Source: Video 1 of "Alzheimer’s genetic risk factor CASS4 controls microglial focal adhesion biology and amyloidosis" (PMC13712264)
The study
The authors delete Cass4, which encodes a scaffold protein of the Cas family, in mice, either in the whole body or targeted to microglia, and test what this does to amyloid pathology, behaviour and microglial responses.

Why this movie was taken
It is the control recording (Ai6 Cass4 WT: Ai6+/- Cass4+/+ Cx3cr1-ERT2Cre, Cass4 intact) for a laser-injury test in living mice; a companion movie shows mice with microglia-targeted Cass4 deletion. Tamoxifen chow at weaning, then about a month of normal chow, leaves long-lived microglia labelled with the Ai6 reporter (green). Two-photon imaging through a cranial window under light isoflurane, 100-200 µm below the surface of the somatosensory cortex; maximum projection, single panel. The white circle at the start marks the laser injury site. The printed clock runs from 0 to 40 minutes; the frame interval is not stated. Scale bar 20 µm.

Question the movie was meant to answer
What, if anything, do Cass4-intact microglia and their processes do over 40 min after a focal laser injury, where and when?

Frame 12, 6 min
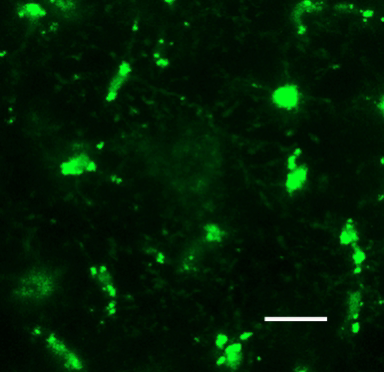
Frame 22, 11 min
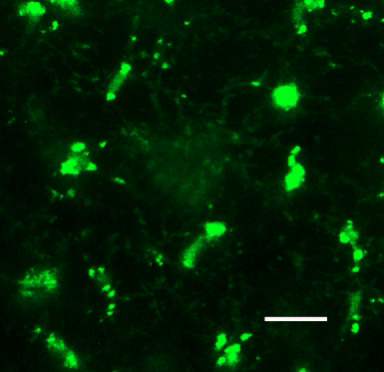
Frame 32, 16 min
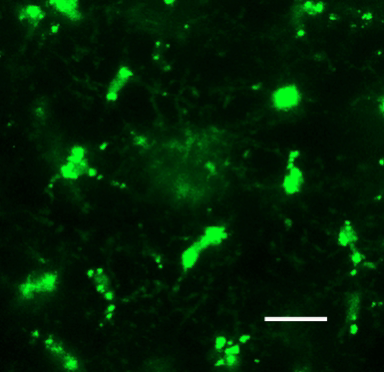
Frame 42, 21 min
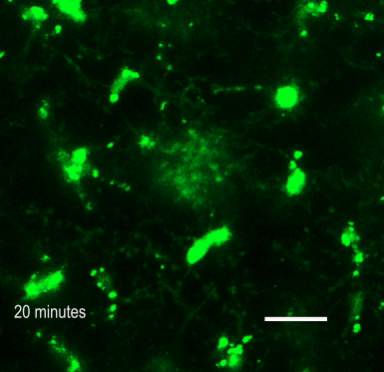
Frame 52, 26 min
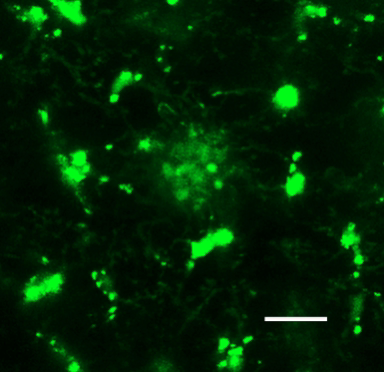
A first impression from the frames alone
An isolated reporter-bright punctum travels steadily toward the wound for most of the recording. Seen: a compact spot about 1-2 µm across starts just beside the clumpy cell. It shifts in the same direction through successive frames and ends close to the satellite clump. I estimate roughly 10 µm of net travel in 40 min, about 0.25-0.3 µm/min. The beaded cell below and the scale bar stay nearly fixed, so whole-field lateral drift does not explain it. Inference: this is several times slower than the early process front (about 2 µm/min), so it may be a different process. It could be a varicosity or organelle-like cargo carried in a dim process, a slowly advancing bulbous tip, or a small fragment being pulled or pushed through the tissue. The notes treated such puncta as static aggregates or lipofuscin. The main alternative is an obliquely running process whose cross-section moves sideways as the focal plane drifts.

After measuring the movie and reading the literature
Bright microglial bead creeps toward a laser wound
In one mouse brain recording, a bright bead about 1.6 µm wide beside one microglial cell crept about 10 µm toward a laser wound in 40 minutes, and a second bright lobe of that cell also moved outward; what the beads are, and whether the injury caused the motion, is untested.

Three things this claim needs could not be tested: the raw 3D stacks, a marker for what the bead is, and the recording before injury. What follows is what one projected movie shows.

When cortex is injured with a laser, nearby microglia send fine processes to the spot. The first reader noticed something slower: a bright bead beside a wound-facing cell that seemed to travel toward the wound.

The bead is real and it moves. It is about 1.6 µm across and can be followed from start to end. After drift correction it moves 10.5 µm, nearly all toward the wound. Its cell body does not go with it: bead and body separate from 8.7 to 17.8 µm. The reader's distance and average speed were right, but 'steadily' was not, because it almost pauses between 20 and 30 minutes and then speeds up. Treating neighbouring steps as dependent weakens the statistics, from p = 5e-5 to about 0.004-0.06.

It is uncommon. Three of 26 followed spots moved more than 5 µm, and two of these moved that far toward the wound. Both of those belong to one cell: the bead and a lobe that leaves the soma and travels 8.3 µm. With a stricter threshold only 1 of 15 spots qualifies. A pair of beads further out moved little in the automatic track. So this is one cell in one movie.

The main artefact is focus drift past a slanted process. Slow focus change probably occurred, and bead position follows slow intensity trends elsewhere. But step-to-step changes do not match, brightness has no trend, and these are maximum projections. I think it unlikely, not excluded.

What the bead is remains inferred. Swellings of the cell's cytoplasm moving outward as it reshapes is the likeliest reading; a carried granule or reporter aggregate is the main alternative. No process ahead of the bead was clearly resolved, and the two moving pieces were not in step. Published process tips near laser wounds move at about 0.8 to 5 µm/min, faster than this bead.

In the Cass4-deleted movie 0 of 11 followed spots moved more than 5 µm, although the tracker recovered 68 of 71 artificial moving beads there. Focus loss, few spots and one field mean this says nothing firm about Cass4.

The paper's text does not mention beads in the passages read; Fig. 6L could not be opened. The nearest relative opened is endosome movement into zebrafish microglial branches. The authors' stacks and baseline would decide the matter.

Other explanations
1) Organelle, lysosomal granule or reporter aggregate carried in a dim process (about 25%): fits compact size, pauses and faster runs, and a bead crossing the gap between neighbours; no marker. Against: in zebrafish microglia lysosomes stayed mostly in the soma. 2) Axial (z) drift past an oblique process (about 12%): slow focus change is likely; bead position correlates with several remote patch intensities as a slow trend (rho 0.79 and -0.83). Against: step changes do not correlate for the bead (all p at least 0.09) or the lobe (p at least 0.28); brightness has no trend; movies are maximum projections. Not excluded without stacks. 3) Slowly advancing bulbous tip (about 8%): much slower than published tips, no stalk resolved. 4) Tissue contraction or fragment pulled along (about 5%): the soma moves the other way and the nearby spot at (109,98) does not follow. Whole-field lateral drift is excluded.

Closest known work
Nearest opened: PMC9674339 (passages): zebrafish microglia move a Rab5 endosome cloud, following the centrosome, into branches toward forming phagosomes; lysosomes stay mostly in the soma. Same: polarized movement of material into a microglial branch. Differs: embryonic zebrafish, labelled organelles, apoptotic neurons. Left as new: unidentified bright beads beside one adult mouse cortical microglial cell moving toward a laser wound. PMC4424843 (passages): bulbous endings thicken and advance to a laser wound, mean peak speed about 4.8 µm/min. PMC6513965 (passages): damage-directed front 1.6-2.6 µm/min. PMC13476746 (passages): fine processes 0.80-0.97 µm/min, soma migration 3.1-4.5 µm/h; bead speed lies between. PMC8973892 (passages): autofluorescent lysosomal granules in somata and proximal processes; motion not described in passages read. PMC10624656 and PMC7367682: search hits, not opened.

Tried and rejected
Lateral drift: too small. Z-drift proxy: slow trends yes, step correlation no. Field-wide convergence of bright spots on the wound: mean 0.045 µm/min, p = 0.04 against random centres, and other centres score as high, so not claimed. An earlier Video 2 run used a wrong wound centre and is discarded. Connecting process: angular profile did not show one. Shared motion of upper and lower beads: not found. Automatic track of the leading lower pair slipped between beads: only 2.6 µm, 1.1 µm toward the wound, so the pair is not counted as moving. Block sign flips weaken the significance. Reporter (ZsGreen) aggregate search: nothing relevant.

